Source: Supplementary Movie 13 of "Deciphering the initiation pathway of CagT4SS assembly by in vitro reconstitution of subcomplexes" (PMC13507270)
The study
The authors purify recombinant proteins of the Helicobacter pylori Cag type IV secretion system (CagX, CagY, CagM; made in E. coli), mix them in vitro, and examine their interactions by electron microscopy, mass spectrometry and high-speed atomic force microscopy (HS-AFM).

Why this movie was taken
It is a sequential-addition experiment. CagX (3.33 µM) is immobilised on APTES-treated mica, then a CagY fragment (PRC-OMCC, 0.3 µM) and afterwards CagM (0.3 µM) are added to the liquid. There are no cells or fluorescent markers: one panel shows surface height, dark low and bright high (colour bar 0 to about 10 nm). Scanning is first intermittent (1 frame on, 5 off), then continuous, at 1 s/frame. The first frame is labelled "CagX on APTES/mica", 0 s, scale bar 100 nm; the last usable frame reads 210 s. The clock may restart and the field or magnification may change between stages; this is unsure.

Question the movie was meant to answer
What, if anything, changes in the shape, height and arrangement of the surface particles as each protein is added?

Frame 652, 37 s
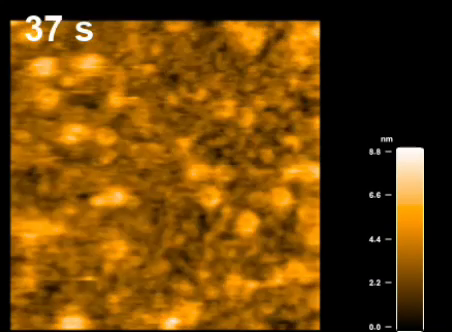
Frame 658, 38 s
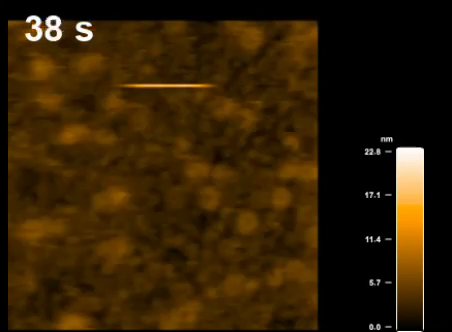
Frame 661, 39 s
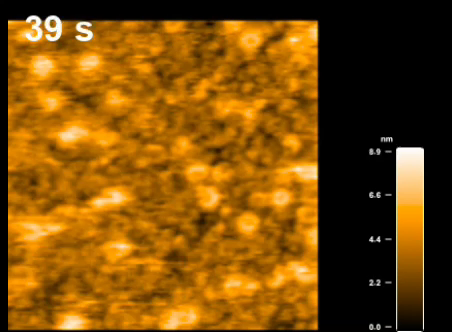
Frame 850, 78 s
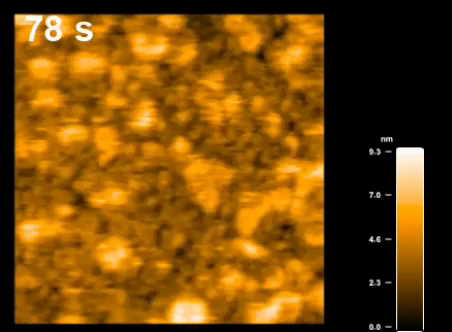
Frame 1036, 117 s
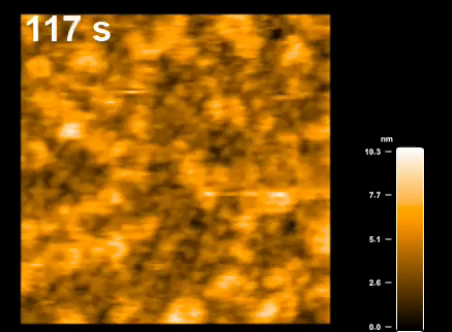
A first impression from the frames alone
CagM acts after a lag of about 50 s, then several separate sites reorganise close together in time. Seen: after CagM injection at clock 11 s the tall particles stay separate to about 62 s. Within roughly 15 s two rings become bridged (62-66 s), an open ring appears near the top (73-74 s) and the bottom particle broadens and rises. Roughness, recorded in the notes as near 1.1 nm for minutes before, reaches 1.4-1.6 nm by about 95 s. Inference: a lag followed by near-synchronous change suggests slow mixing, a threshold coverage, or CagM oligomerising before it can bind productively. One-by-one docking from the start would look different. A sudden change of tip or force is the main rival.

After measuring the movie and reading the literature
Delayed surface change after CagM is added
In one scanned field, after the bacterial protein CagM is added, the protein-covered surface keeps its roughness for about 45 seconds and then roughens gradually and patchily, a delay most simply explained by the time CagM needs to arrive and build up.

CagM helps build the core of the Helicobacter pylori Cag secretion machine. Here it is added to a carpet of CagX rings already exposed to CagY. The first reader saw little for about 50 s, then several sites changing nearly together. The tests that would settle the cause (a mixing tracer, buffer-only injection, dose series and raw force data) cannot be run on these files.

The delay is real in this one field. Calibrated roughness stays at 0.95-1.01 nm to about 62 s, then climbs to 1.26 nm at 93-98 s and about 1.4-1.5 nm later. A broken-line fit turns at 56 s (53-59), about 45 s after injection; other measures turn between 50 and 72 s. All three named local events are visible at about the stated times.

The near-synchrony is not supported. Likeness to the early image falls slowly through the lag and faster afterwards. Of 64 ring-sized tiles, 62 eventually show a large change, spread over 70-168 s (10-90%); first detectable changes span 60-105 s, although that search began only at 50 s. The named events are the early, conspicuous ones.

A tip or force change is not favoured but not excluded: fine texture shows no step and 4 of 7 reference particles are steady, but 3 of 7 lose 0.44-0.81 nm between 62-67 and 74-79 s.

A similar delay follows CagM in 2 of 2 other ring-covered fields: near 67 s at 142 nM on CagX, and, more weakly, near 27 s at 571 nM on CagX-CagY. In the one CagY-addition movie roughness does not rise. On bare APTES-mica, CagM first appears about 20-28 s after what seems to be injection, so part of the delay needs no rings.

My reading, about 65% likely, is slow delivery and accumulation, with early molecules hidden by the crowded surface. A threshold or nucleation lag is the best rival (about 20%); the paper's cooperativity data make it reasonable. The movies differ in scaffold and substrate, and lag times concentration is not constant, so neither is proven.

Supplementary Fig. 24a shows the sequence, unchanged at 12 s and with an arc at 66 s, without measuring the lag. Supplementary Fig. 26f, where CagM makes no double rings on premixed CagX-CagY on APTES, warns that some roughening here may be non-specific. The nearest outside paper, on the membrane attack complex (PMC6502846), measured slow initiation and fast growth properly. What is left as new is a measured delay in one field: a useful reminder about controls, with low novelty.

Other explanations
1. Coverage threshold or surface nucleation as a true molecular lag, about 20% as main cause. For: the paper reports cooperative CagM binding (2.7-fold on CagX, 4.2-fold on CagX-CagY) and small oligomers, then filaments, then rings on APTES; lag falls with concentration. Against: supply predicts the same; not separable without a mixing clock.
2. Arrival of preformed CagM oligomers, about 5%. For: authors describe outer rings binding intact on CagX-CagY. Against: here mostly arcs and patches. Not tested quantitatively.
3. Tip or set-point change, about 7%. For: 3 of 7 reference particles lose 0.44-0.81 nm between 62-67 and 74-79 s. Against: fine texture and frame-to-frame correlation show no step, 4 of 7 particles are steady, and roughness goes on rising for 100 s. The losses could also reflect a rising line median as CagM covers the surface, since absolute height is lost. Raw force data are not available.
4. Liquid addition or continuous scanning alone, about 3%. Against: after CagY addition in Movie 14 roughness falls, 1.19 to 0.90 nm. For: no buffer-only or continuous-scan control on this surface; Movie 14 is already falling before and its decline flattens near 51 s.

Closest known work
PMC13507270 (source, opened): the same data; shows the time points, reports cooperative and concerted CagM binding and slow adsorption. Left as new: only the measured delay in one field and its recurrence in two non-matched movies.
PMC6502846 (membrane attack complex by rapid AFM, passages opened): nearest outside paper; same kind of time-lapse AFM after adding a subunit, slow initiation then fast oligomerisation. It differs in tracking single pores and identifying the first C9 as the bottleneck, which this movie cannot do.
PMC7545167 (septins by HS-AFM, abstract only): diffusion-driven filament assembly, complex higher-order structures; different protein.
PMC11024343 and PMC7511236 (Cag core-complex cryo-EM, search text only): CagM in the outer membrane cap; no kinetics.

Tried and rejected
Display scaling as the cause: rejected after per-frame calibration. Tip or force step: not favoured but not excluded, since 3 of 7 reference particles lost height. Step over the whole field: not supported by tile onsets; no significant gradient across the field. One registration script failed and was rewritten; one returned no output. Movie 11 roughness is dominated by tall aggregates and its hinge is small; halos from about 23-31 s and falling similarity support it. Literature searches found no report of a CagM lag outside the source paper.

